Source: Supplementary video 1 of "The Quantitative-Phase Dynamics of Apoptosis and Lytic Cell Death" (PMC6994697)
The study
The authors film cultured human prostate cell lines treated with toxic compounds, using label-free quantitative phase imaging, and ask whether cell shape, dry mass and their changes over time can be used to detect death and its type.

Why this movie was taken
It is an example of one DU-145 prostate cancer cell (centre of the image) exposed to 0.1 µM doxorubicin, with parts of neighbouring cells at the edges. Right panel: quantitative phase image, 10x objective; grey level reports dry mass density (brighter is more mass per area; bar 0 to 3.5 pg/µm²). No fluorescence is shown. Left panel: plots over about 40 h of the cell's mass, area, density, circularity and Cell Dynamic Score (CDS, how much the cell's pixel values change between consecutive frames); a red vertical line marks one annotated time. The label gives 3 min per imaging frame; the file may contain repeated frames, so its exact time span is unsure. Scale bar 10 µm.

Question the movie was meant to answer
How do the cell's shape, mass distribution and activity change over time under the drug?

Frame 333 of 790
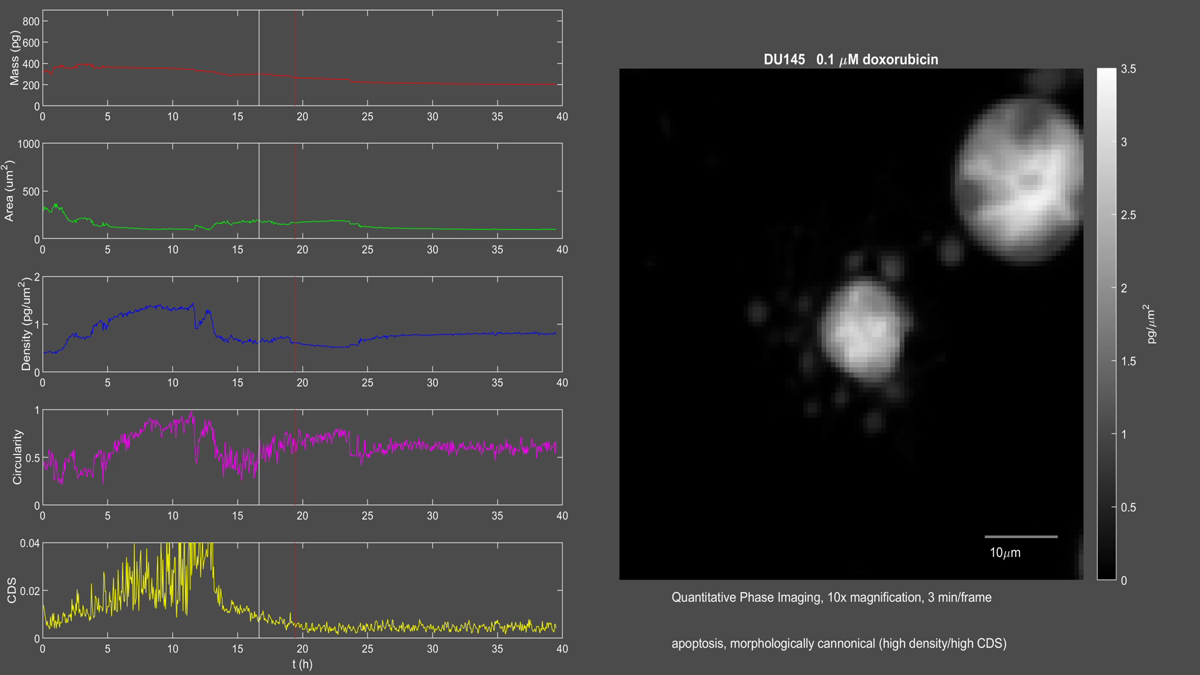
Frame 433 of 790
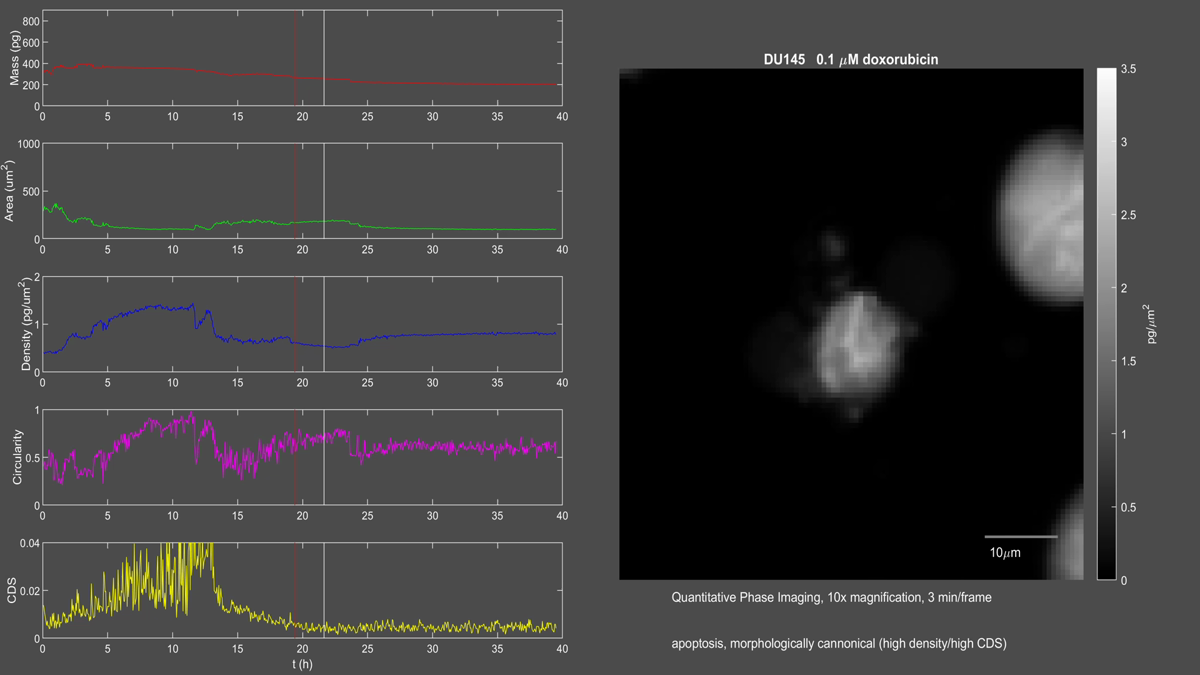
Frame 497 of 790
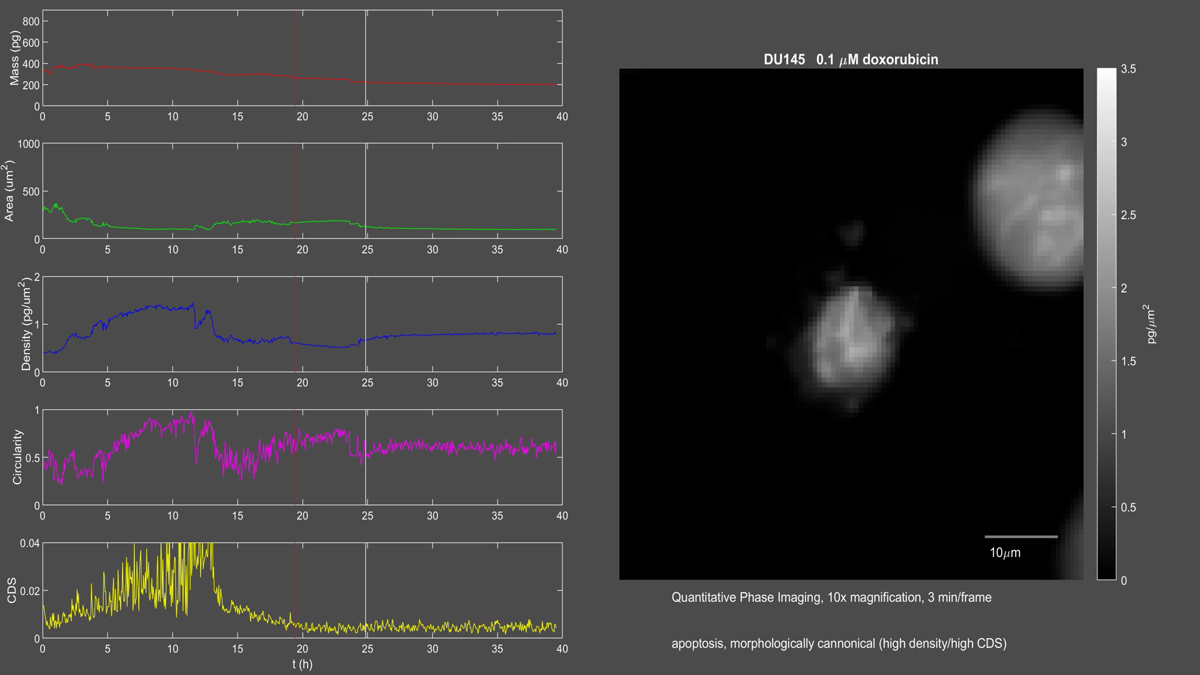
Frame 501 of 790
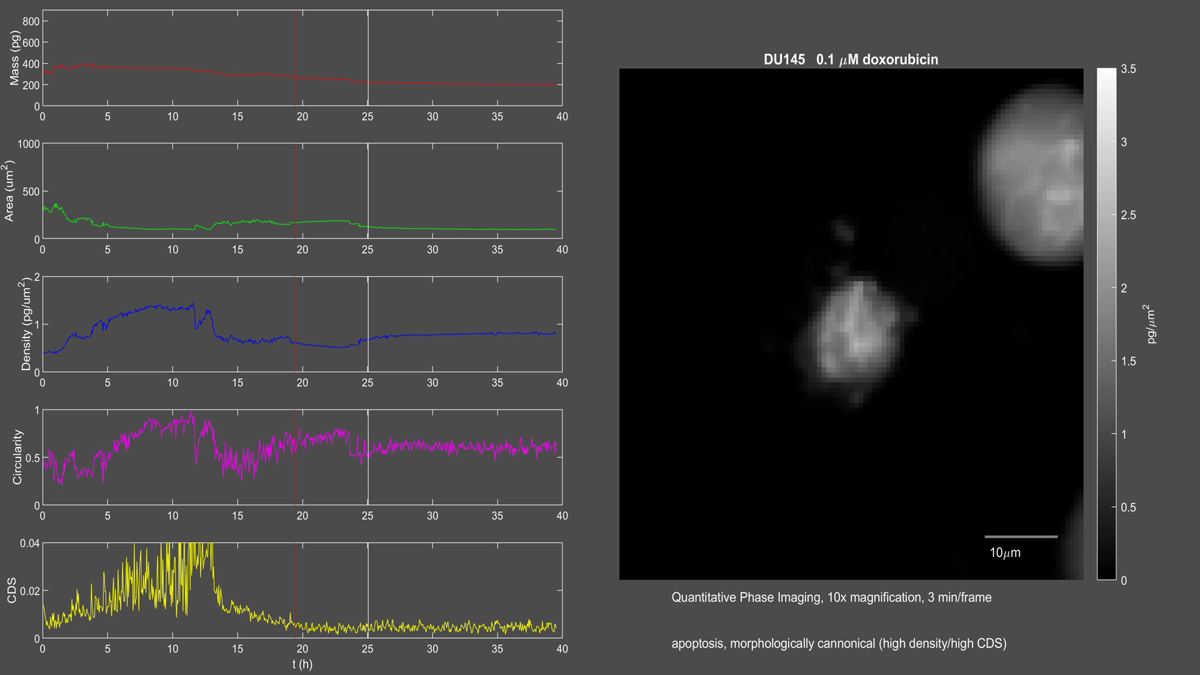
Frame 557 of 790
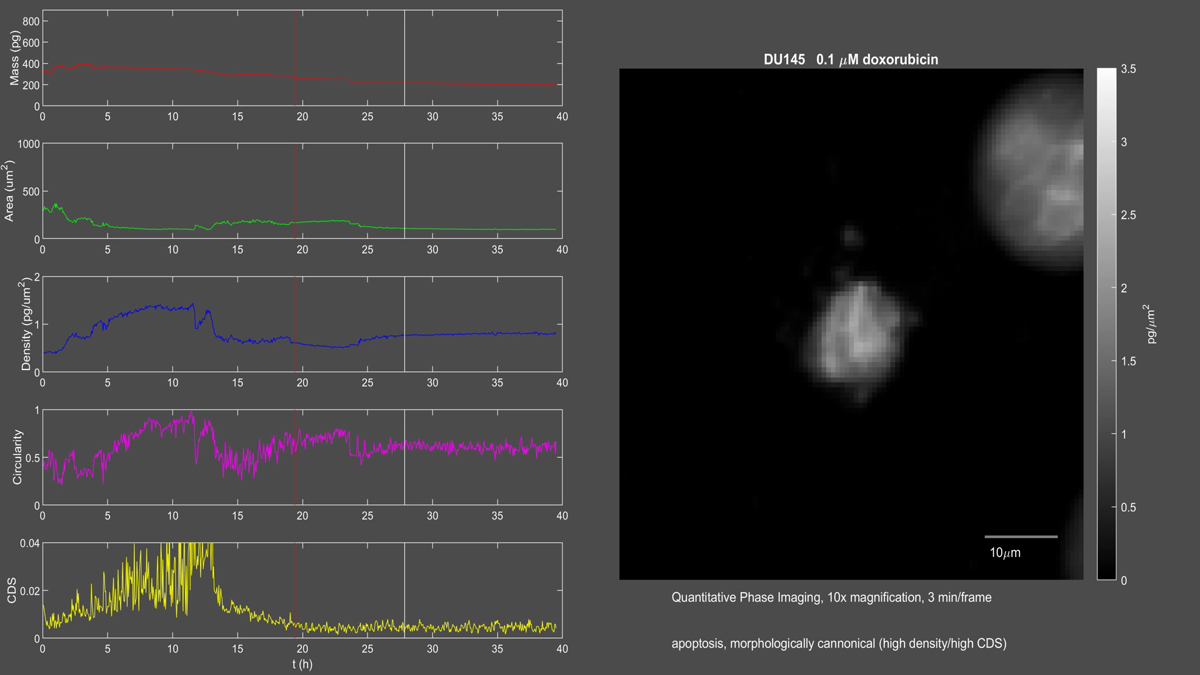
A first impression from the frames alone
A balloon keeps swelling for about 4 h after the annotated death time, then empties alone: rupture looks compartmental. Seen: mass falls around the annotated line (~19.4 h), yet the upper balloon continues to widen and dilute until ~23.6 h. It then loses most of its contents in one or two frames, leaving a same-size ghost, while the core and the opposite balloon barely change. Established: continued osmotic swelling requires a membrane that still holds solutes. Inference: if the line marks whole-cell rupture, this balloon must have been sealed off from the leaking core, or the first lesion was partial or resealed. Lytic death would then be several separate membrane failures instead of one moment, and a single rupture time would be ambiguous.

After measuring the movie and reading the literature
Dying cell's balloon swells; its "emptying" is artefact
In one dying cancer cell a pale balloon really does keep swelling for about four hours after the marked membrane-rupture time, but its sudden "emptying" happens in the same step in which nearly the whole picture, including a neighbouring cell, darkens by a similar amount.

Two tests that the original idea needs cannot be run here: no dye image exists for this cell between 16:30 and 30:00, and nothing reports whether balloon and core are connected. What follows rests on one cell and one balloon.

As a doxorubicin-treated prostate cancer cell reaches the end of apoptosis, pale balloons bulge from its flanks. The upper one appears at about 19 h, around the annotated rupture, and grows from about 4.5 to 6.8 µm radius by frame 461 while its brightness nearly halves. Its dry mass stays near 9-12 pg. It therefore seems to take up water while holding its contents for about four hours. That half of the observation stands.

The sudden emptying does not. Between frames 471 and 473 all nine brightness classes darken. Outside the balloon, 122 of 145 image blocks fall, including 67 of 71 in the neighbour's region, and this is the most coherent of 199 late steps by a wide margin. The balloon is only about 8 grey levels above black, so losing 4 nearly erases it, while a core at 110 looks unchanged. Other structures predict a loss of 3.2 levels; the balloon lost 3.8 and adjacent structures 4.3. In the paper's Fig. 3a, three of four cells drop in mass at about 23.6 h. This cell's plotted drop, about 20 pg, exceeds the balloon's content.

Some results count against a simple offset. It is uneven across the frame. The plain average fall is 2.6 levels, which would leave about 16% of the balloon's signal as a possible real loss. The other movie changes most in non-black area at the same frame but shows no coherent darkening. I therefore claim an imaging step in this field only; its cause is untested.

Swelling after dye entry does not require a sealed balloon. The red line is tied to propidium iodide entry, and membranes that pass small molecules but trap large ones let cells swell. Ballooning before final lysis is known in secondary necrosis and pyroptosis. In Fig. 7 one other cell has two dilute balloons that contain propidium iodide and caspase reporter. This makes sealing unnecessary, not impossible. Fig. 6 leaves it open for this cell.

The left fringe retracts at 24.2-25 h while the neighbour brightens, so that change is probably real, but the core moves too.

In sum, this is ordinary late-apoptotic swelling followed by an imaging step. Abrupt mass steps in such traces should be checked against neighbouring cells before being read as rupture.

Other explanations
1. Real, near-complete rupture of a sealed balloon at 23.6 h. For: abrupt, with a same-size ghost. Against: the whole frame steps and the balloon loses about what is predicted. 0.04.
2. A partial loss (about 16-25%) coinciding with the offset. For: the plain mean offset leaves -1.2 grey. Against: nearby structures fell more than the balloon (-4.3). 0.1-0.15; cannot be excluded with clipped 8-bit video.
3. A sealed balloon that swells without rupturing then. For: content retained for ~4 h. Against: leaky membranes that retain macromolecules also swell, and balloons on 1 other cell contain PI. ~0.2.
4. Growth by flattening or membrane sliding. For: QPI cannot give height, and the profile is fairly flat. Against: a round, smooth outline. ~0.1.
5. Focus change as the cause of the step. Lateral shift is <=0.25 px; axial focus was not tested. It would still be an imaging cause.
6. The left-fringe loss at 24.2-25 h as a second true rupture. For: the neighbour brightens, so it is not a plain downward offset. Against: gradual, with core displacement. ~0.35.

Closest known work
Nearest: PMC6994697 (opened, the source), same cell and same mass step in Fig. 3a, and PI-positive balloons on another cell in Fig. 7, neither interpreted. PMC3720895 (opened, passages): permeabilised U937 cells take up water because large solutes stay trapped, swell, form "blisters" and rupture; same principle, but whole cells and a different insult. PMC5216131 (opened, passages): caspase-3 cleavage of DFNA5 takes blebbing apoptotic cells to membrane ballooning; same sequence, no dry mass per balloon. PMC9754625 (opened, passages): glycine or NINJ1 loss keeps pyroptotic macrophages ballooned with LDH release suppressed; different death type. PMC12401683 (opened; only abstract and reference passages returned): NINJ1 and content release of apoptotic bodies. PMC13673092 (search abstract only): permeabilisation and terminal rupture are distinct. Left as new: only a dry-mass record of one balloon swelling for ~4 h at ~9-12 pg, a new number for a known kind of event.

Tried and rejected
Balloon-specific emptying: tested by brightness classes, regions, a plane prediction with five comparison steps, constant-offset mass correction and block coherence over 199 steps. The +3.7 grey used for the mass correction is close to the balloon's own loss, so the restored 11-13 pg is a consistency check, not independent proof. Pure multiplicative dimming rejected: bright and dark classes fall by similar absolute amounts. Lateral image shift rejected. My earlier claim that video 2 repeats the step is weakened: its coherence rank is 25 of 199. In the main movie, the low-grey mean alone ranks 473 only 7th of 199, because moving edges dominate that measure. Mass-trace digitisation worked for the main movie (254 to 233 pg across 23.55-23.7 h, more than the balloon contained) and failed for video 2. Only every second file frame was kept, so one versus two frames cannot be separated.

